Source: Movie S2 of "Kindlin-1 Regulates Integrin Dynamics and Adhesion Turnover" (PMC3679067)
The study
The authors work with immortalised human keratinocytes from a patient with Kindler syndrome, a skin-blistering disease caused by loss of the integrin co-activator kindlin-1. They compare these cells (KS) with KS cells given back full-length eGFP-kindlin-1 (KSK) or a truncated form lacking the integrin-binding region, and examine adhesion, spreading, migration and integrin behaviour.

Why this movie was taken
It is the full-length kindlin-1 condition of a three-movie set (KS, KSK, truncated). Living KSK cells stably express eGFP-kindlin-1 and mCherry-vinculin, a focal adhesion marker, and sit on collagen-1-coated glass. TIRF microscopy shows only the cell-substratum interface (penetration depth 90 nm). The same field is shown twice: mCherry-vinculin left, eGFP-kindlin-1 right. Colours are the ImageJ 'fire' lookup table and code intensity (black/blue low, through purple and red, to orange/yellow high), not different markers. One image every 30 s, about 30 min in total; no clock or scale bar is visible in the frames supplied.

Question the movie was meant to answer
Where are vinculin and kindlin-1 at the cell base, how do their distributions compare, and how do the adhesions and cell shape behave over time?

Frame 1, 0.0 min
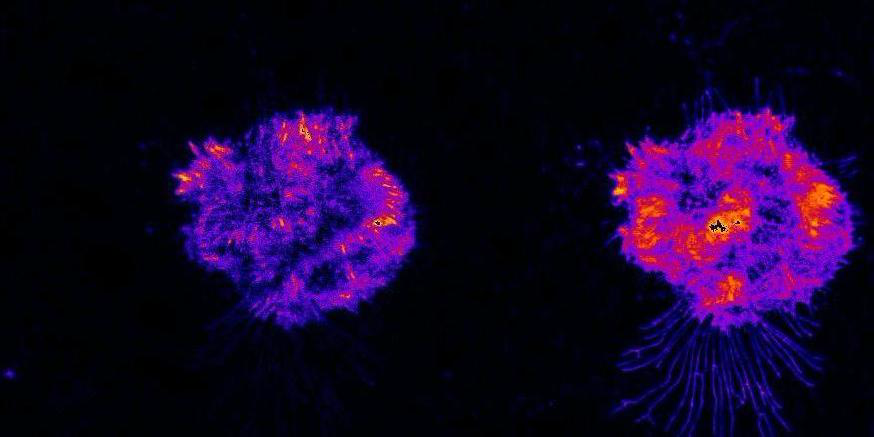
This is a single keratinocyte holding itself onto collagen through integrins, probably mainly α2β1, the usual collagen receptor in these cells. Kindlin-1 binds the integrin β tail and, together with talin, switches the receptor into its high-affinity state. Vinculin joins where talin is stretched by actomyosin, reinforcing the link to actin. Kindler cells lack kindlin-1; this one has the full-length protein back, so the movie asks where kindlin-1 works relative to vinculin and whether adhesions and cell edge remain dynamic.

At the start the cell is spread and already anchored. Vinculin concentrates in short streaks, mostly pointing inward from the margin and clustered in a few edge sectors, as expected of focal adhesions under tension, with only scattered spots beneath the centre. Kindlin-1 shares some of these edge sites but also occupies broad patches under the cell body. Those could be integrin- or membrane-bound protein, or simply cytosolic protein where the membrane lies closest to the glass.

Long, partly branched fibres fan out from one side, rich in kindlin-1 and only faintly marked by vinculin. They are probably retraction fibres, left attached as the cell withdrew from that ground. That suggests earlier movement or contraction away from them, which a single frame cannot confirm.

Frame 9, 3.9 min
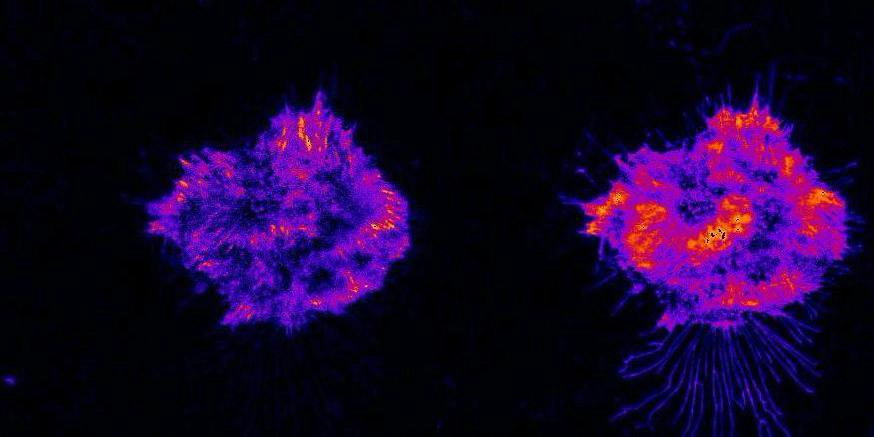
The keratinocyte is pushing out its margin in a few sectors while older adhesions hold the rest, so its edge is clearly dynamic. On the flank opposite the densest row of vinculin streaks, fine kindlin-1-positive spikes, probably filopodia, appear first, and from about 2.4 min a broader protrusion fills in among them. Actin polymerisation probably drives this. Kindlin-1 is strong in the new tip while vinculin is still modest, which would fit integrin engagement before tension recruits much vinculin, although cytoplasm or membrane carrying kindlin-1 into the new tip could also contribute.

A second sector sharpens into spiky projections, yet its brightest vinculin streak stays put as the edge advances past it: that adhesion is anchored to collagen and resists sliding.

The large kindlin-1 patch near the opposite margin dims by about a quarter within the first 30 s, and the vinculin around it falls almost as much while the brightest streaks there remain. Such a matched drop fits membrane lifting slightly from the glass better than selective loss of kindlin-1; part of it is a dimming of the whole cell in that one frame. The trailing fibres barely move, supporting their identity as attached retraction fibres.

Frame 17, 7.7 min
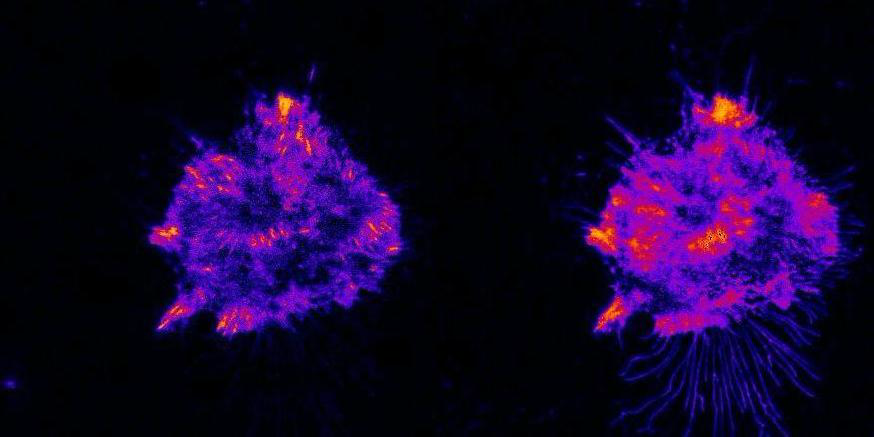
The keratinocyte is concentrating its grip into a few peripheral anchors while releasing the margin between them, becoming more angular. On the side bordering the retraction fibres, a small lobe gains vinculin streaks and kindlin-1 by about 5.8 min, and beside it a thin spike thickens into a narrow arm. In the arm both proteins intensify by 7.3 min; kindlin-1 seems slightly ahead, but by less than one 30 s step, too little to settle the order. Actin polymerisation probably extends the arm, with integrin clustering and myosin tension then building its adhesion.

In the earlier protrusion, vinculin has now strengthened where kindlin-1 was already high, fitting adhesion maturation. At the opposite end from the retraction fibres, a new lobe gains both proteins at its tip, while the neighbouring spike withdraws and leaves a thin fibre.

Elsewhere, the flank beside the fibres loses most of its vinculin streaks and its kindlin-1 dims: adhesions there are probably disassembling, although membrane lifting would also lower both signals. A central row of vinculin streaks has strengthened by about half since the start beneath the brightest kindlin-1 patch, which has not brightened with it. Adhesions are therefore maturing under the body too, possibly on integrins that kindlin-1 already occupied.

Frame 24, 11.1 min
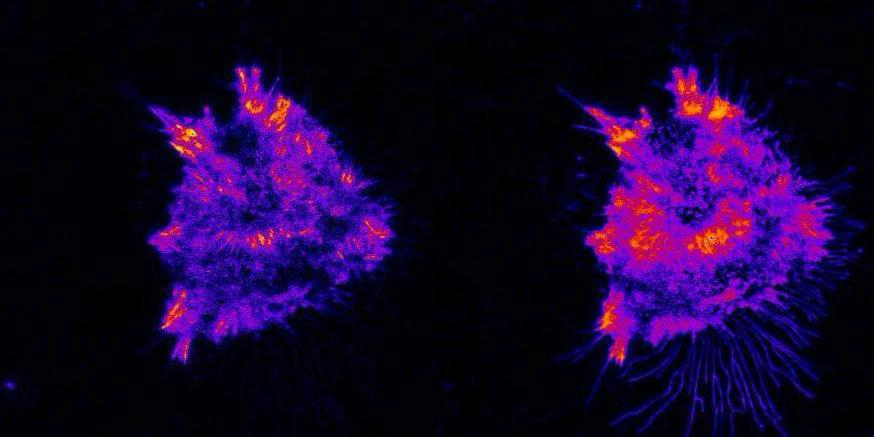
The keratinocyte is building new anchors at several corners while loosening its hold along other stretches, so its grip is being redistributed. On the side away from the retraction fibres, a sector already bearing kindlin-1-positive spikes fills in from about 8.7 min. Vinculin streaks there are bright by 9.7 min, and a tip pushes past them by 10.2 min. The neighbouring lobe repeats this: its second vinculin cluster strengthens, then paired projections advance ahead of it. Actin polymerisation probably drives the edge, and the adhesions behind give it something to push against. Both markers strengthen without a resolvable order, but the newest tips, including a fresh branch from the narrow arm, are relatively richer in kindlin-1.

Meanwhile, vinculin streaks beside that arm fade, as do many on the far flank. There the margin withdraws slightly, exposing more kindlin-1-positive fibres, which supports the retraction-fibre reading. The central vinculin row persists, so turnover is local. Between the two new protrusions both signals fall, probably because the membrane lifts from the collagen.

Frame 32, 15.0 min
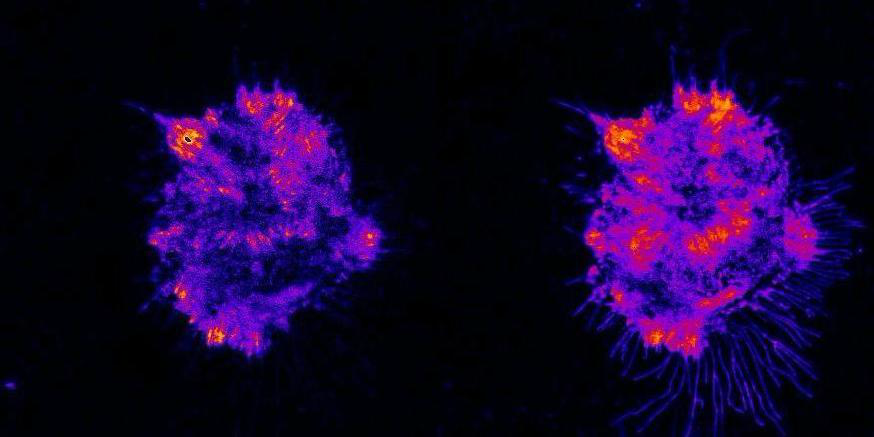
The keratinocyte is shifting its grip: it abandons one anchor while building another beside it. The narrow arm's tip draws back by about 13 min, and its vinculin streaks break into smaller remnants as kindlin-1 falls. Meanwhile the adjacent margin pushes out among the retraction fibres, so the cell is re-entering ground it probably once left. Both proteins are strong in this lobe by 12.6 min, again without a clear order, and its adhesions persist as the edge advances.

The two protrusions opposite pull in their tips, leaving thin kindlin-1-positive fibres; in one, vinculin gathers into a compact, intense cluster. Another corner becomes a narrow knob as the margin beside it withdraws. Actomyosin contraction probably retracts the less firmly anchored edge while the remaining adhesions resist.

Centrally, the vinculin row dims by about a fifth but persists, while kindlin-1 over it falls somewhat less. A neighbouring kindlin-1 patch brightens to about 12.6 min, then fades by 15 min together with the vinculin in the same area. That matched loss fits the membrane there lifting a little from the collagen, and does not by itself separate a kindlin-1 pool from adhesions.

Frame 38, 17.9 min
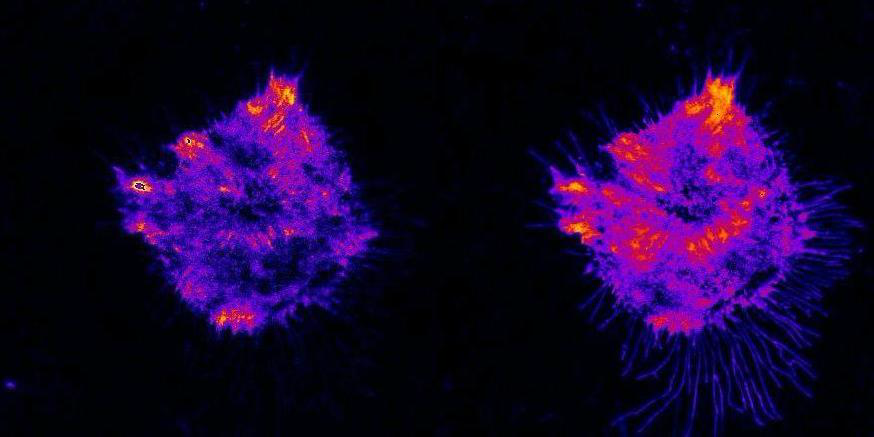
The keratinocyte is moving its grip away from the retraction fibres: it builds anchors on the opposite side while giving up ground nearer the fibres. At 16.0 min a faint patch of both proteins appears just beyond the visible margin, seemingly detached. It is probably the tip of a protrusion touching down while its base still arches above the TIRF layer. Within about a minute vinculin there is among the cell's most intense, and kindlin-1 is strong too; then the gap behind fills in, as if the membrane settles onto the new foothold. The next anchor along advances slightly and becomes rich in kindlin-1 with only modest vinculin, so the ratio differs between neighbouring adhesions.

The older compact vinculin cluster beside them shrinks, and the far lobe narrows to a sharp tip held by persistent adhesions as its flank withdraws. The lobe that re-entered the retraction fibres also pulls its edge back, yet its vinculin cluster stays bright and moves inward with it while kindlin-1 there dims somewhat. That advance was short-lived, but the lobe is still anchored: probably myosin-driven contraction draws the margin in and keeps these adhesions under load.

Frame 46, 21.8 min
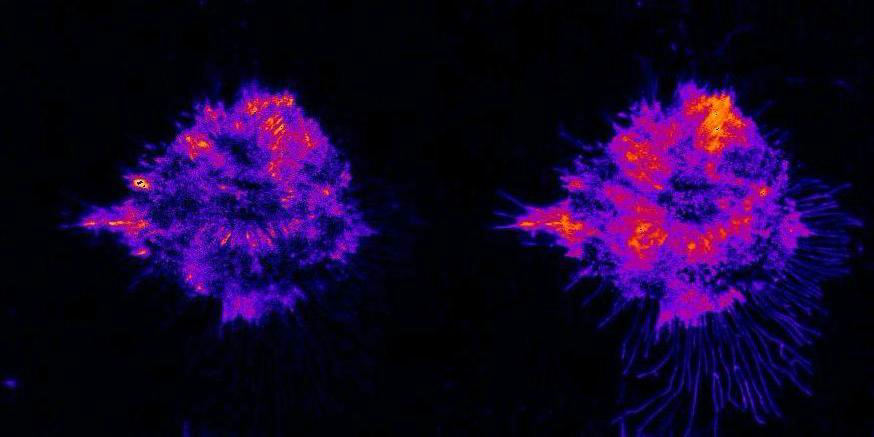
The keratinocyte is replacing one anchor with its neighbour on the side away from the retraction fibres. The site that was rich in kindlin-1 with only modest vinculin puts out a fine spike by 19.4 min, which thickens from about 20.3 min into a narrow arm. Vinculin forms a long streak along its axis while kindlin-1 stays strong, as if integrins were already engaged there before actin polymerisation drove the extension and tension elongated the adhesion. That order is suggestive in this one case only.

The intense vinculin cluster next to it stays fixed but shrinks, and its kindlin-1 drops far more, so the two proteins can part in either direction; slower vinculin loss is one possibility.

The far lobe's sharp tip withdraws into a blunt edge, keeping its inner vinculin streaks, while the adjoining flank spreads and gains small vinculin clusters. Beside the retraction fibres, the lobe broadens as its vinculin cluster disperses, so spreading there does not depend on retaining that adhesion.

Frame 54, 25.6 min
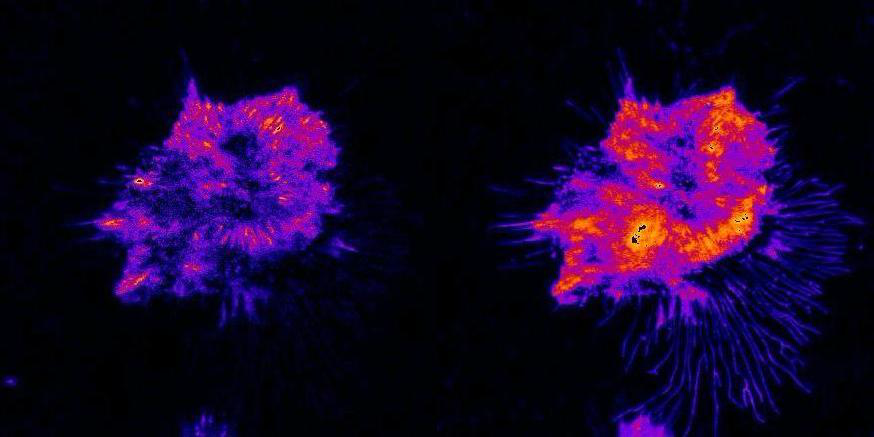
The keratinocyte is drawing back from the retraction-fibre side while anchoring a new corner at the far end of the opposite side. The lobe beside the fibres collapses into strands, mostly after 24 min, and the adjoining margin withdraws to a smooth edge, leaving kindlin-1-positive fibres outside it. This directly supports the retraction-fibre reading. Meanwhile, a spike carries both proteins by 23.2 min, then widens into a corner with strong vinculin streaks. The adjacent narrow arm shortens, leaving fine fibres, as if contraction wins where grip is weaker.

Kindlin-1 rises broadly under the cell body, fastest between 24.2 and 25.2 min, while the central vinculin row stays much the same. Closer membrane apposition alone should probably lift both signals, so kindlin-1 may be accumulating at the basal membrane without matching vinculin recruitment, although differing cytosolic pools could also explain this.

Beyond the fibres, a separate patch, probably a neighbouring cell's edge, appears rich in kindlin-1 with modest vinculin.

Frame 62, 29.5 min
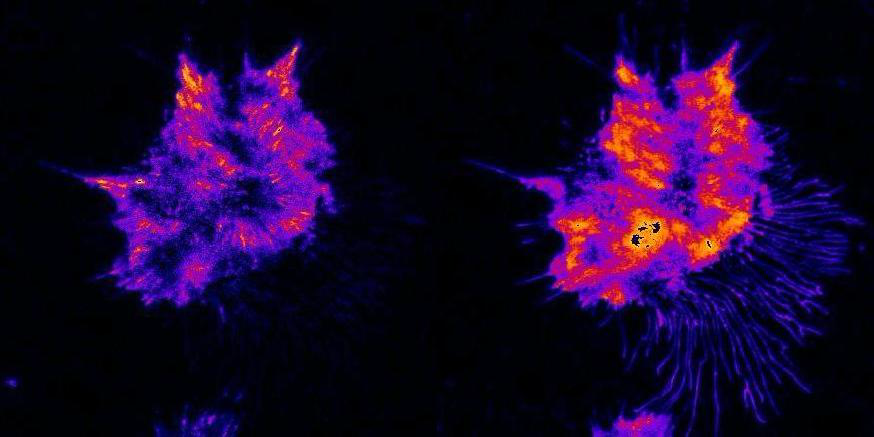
The keratinocyte is re-anchoring again, pulling further from the retraction fibres while extending two horns at the end facing away from them. One horn starts as a spike and widens by 27 min. Vinculin streaks and kindlin-1 build up in it side by side through 28 min, and kindlin-1 then jumps once more around 29 min. In the other horn both also rise within about 30 s of each other, kindlin-1 slightly ahead, before a second vinculin streak forms along its lengthening tip. Neither horn shows vinculin arriving first.

The old compact vinculin cluster stays put as an arm grows past it from about 27.6 min. The arm carries strong vinculin but modest kindlin-1, so this anchor probably still supports actin-driven protrusion. Meanwhile, the neighbouring narrow arm withdraws, and the corner built after 23 min loses its vinculin streaks but keeps most of its kindlin-1, perhaps because tension has fallen.

The brightest kindlin-1 is now in a patch beside the central vinculin row, over vinculin-poor membrane. It is not the patch that was brightest over the row early on: it already existed, and has overtaken it. Mature adhesions cannot explain its brightness; protein bound to the membrane, or cytosol close to the glass, could.

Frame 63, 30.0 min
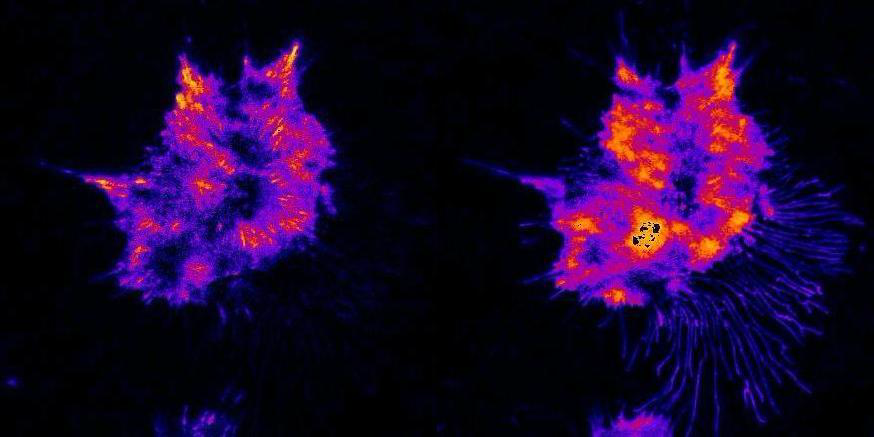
In its last half minute the keratinocyte mostly holds its outline, so its two horns and side arm are probably temporarily balanced between protrusion and contraction, while the retraction fibres outside the cell barely move. Vinculin streaks stay bright in all three, and the one at the tip of one horn grows sharply stronger.

Beneath the body too, vinculin strengthens by about a third in a cluster of streaks just inside the margin facing the fibres and in a more central patch. Kindlin-1 does not rise to match: it slips slightly overall and becomes patchier along that margin, so closer membrane contact alone should not explain the change. Existing integrin sites may be recruiting more vinculin as tension builds, but vinculin rises a little across the whole cell in this one 30 s step, so fluctuation between frames cannot be excluded.

The brightest kindlin-1 patch still overlies vinculin-poor membrane, supporting a pool outside mature adhesions, cytosolic or membrane-associated. Across the movie, both proteins share peripheral adhesions and kindlin-1 is broader. At most newly built sites kindlin-1 rises slightly ahead of vinculin, by less than the interval between images. Adhesions form and disappear within minutes as the cell reshapes, so this rescued cell's grip is dynamic; comparing it with KS cells requires the companion movies.

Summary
The keratinocyte grips collagen through integrins, probably mainly α2β1. Kindlin-1 and talin activate integrins, and vinculin reinforces adhesions under actomyosin tension. At 0 min the cell is broadly rounded, with vinculin streaks in a few edge sectors, wider kindlin-1 patches beneath the body and kindlin-1-rich fibres on one side.

By 7.7 min it is angular, held by separate corner anchors, and a central vinculin row has strengthened. Through 17.9 min it builds and abandons neighbouring anchors within minutes. One flank withdraws, exposing many more fibres and supporting their identity as retraction fibres. A lobe re-enters the original fibre field around 15 min, draws back while still anchored, loses its vinculin after about 20 min and collapses mostly after 24 min. Kindlin-1 rises under the body around 24–25 min. By 30 min two horns and a side arm carry strong vinculin.

The cell thus shifts away from the fibres by about 0.4 of its diameter, by repeatedly re-anchoring. Actin polymerisation probably drives the protrusions and myosin the withdrawals, though neither was imaged.

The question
Vinculin concentrates in discrete streaks, mainly in peripheral anchors, with a smaller central row. Kindlin-1 shares many peripheral sites (7.7 and 17.9 min) but also fills broad basal patches and marks retraction fibres where vinculin is faint (0, 25.6 and 30 min). Adhesions assemble and disappear within minutes, and the margin protrudes and retracts as they do.

The movie answers the distribution and dynamics clearly for this cell. It answers recruitment order only partly: at most newly built sites kindlin-1 reaches half its rise slightly before vinculin, by roughly a quarter of a minute, which is less than the 30 s interval. The lead is smaller in the truncated-kindlin movie, but each condition is one cell, and kindlin-1 spread on arriving membrane could give the same result. In other cells kindlin-1 diffuses along the membrane outside focal adhesions (PMC8149821). It cannot show that kindlin-1 causes this behaviour. In the companion movies the KS cell, without kindlin-1, also forms and loses strong vinculin clusters within minutes. Its footprint looks smaller and it moves further (if the scale is the same), so turnover alone is not a sign of rescue; more cells are needed.

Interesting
1. Kindlin-1 persists on retraction fibres, at about a quarter of its level under the cell, where vinculin is only a few per cent. It may remain with integrins under low tension, or simply bind membrane. In the truncated-kindlin movie the few trailing fibres barely show that protein, which leans toward integrin binding, but that signal is weak. Test with active-β1 staining, a membrane marker, and kindlin-1 mutants defective in integrin or lipid binding.

2. By 25.6–30 min, the brightest kindlin-1 patch lies over vinculin-poor membrane, beside the central vinculin row. It could be a membrane-bound pool outside mature adhesions, or cytosol close to the glass. I am fairly confident of the mismatch, less of its cause. Test with FRAP, plus a cytosolic fluorophore and a membrane dye as TIRF controls.

3. Neighbouring anchors differ in their vinculin-to-kindlin-1 ratio. At 30 min the side arm is vinculin-strong but kindlin-1-modest, and the corner built after 23 min kept most kindlin-1 while losing vinculin streaks. The ratio may track tension or adhesion age; this is speculative. Test with traction force microscopy or a vinculin tension sensor, faster imaging and acute myosin inhibition.

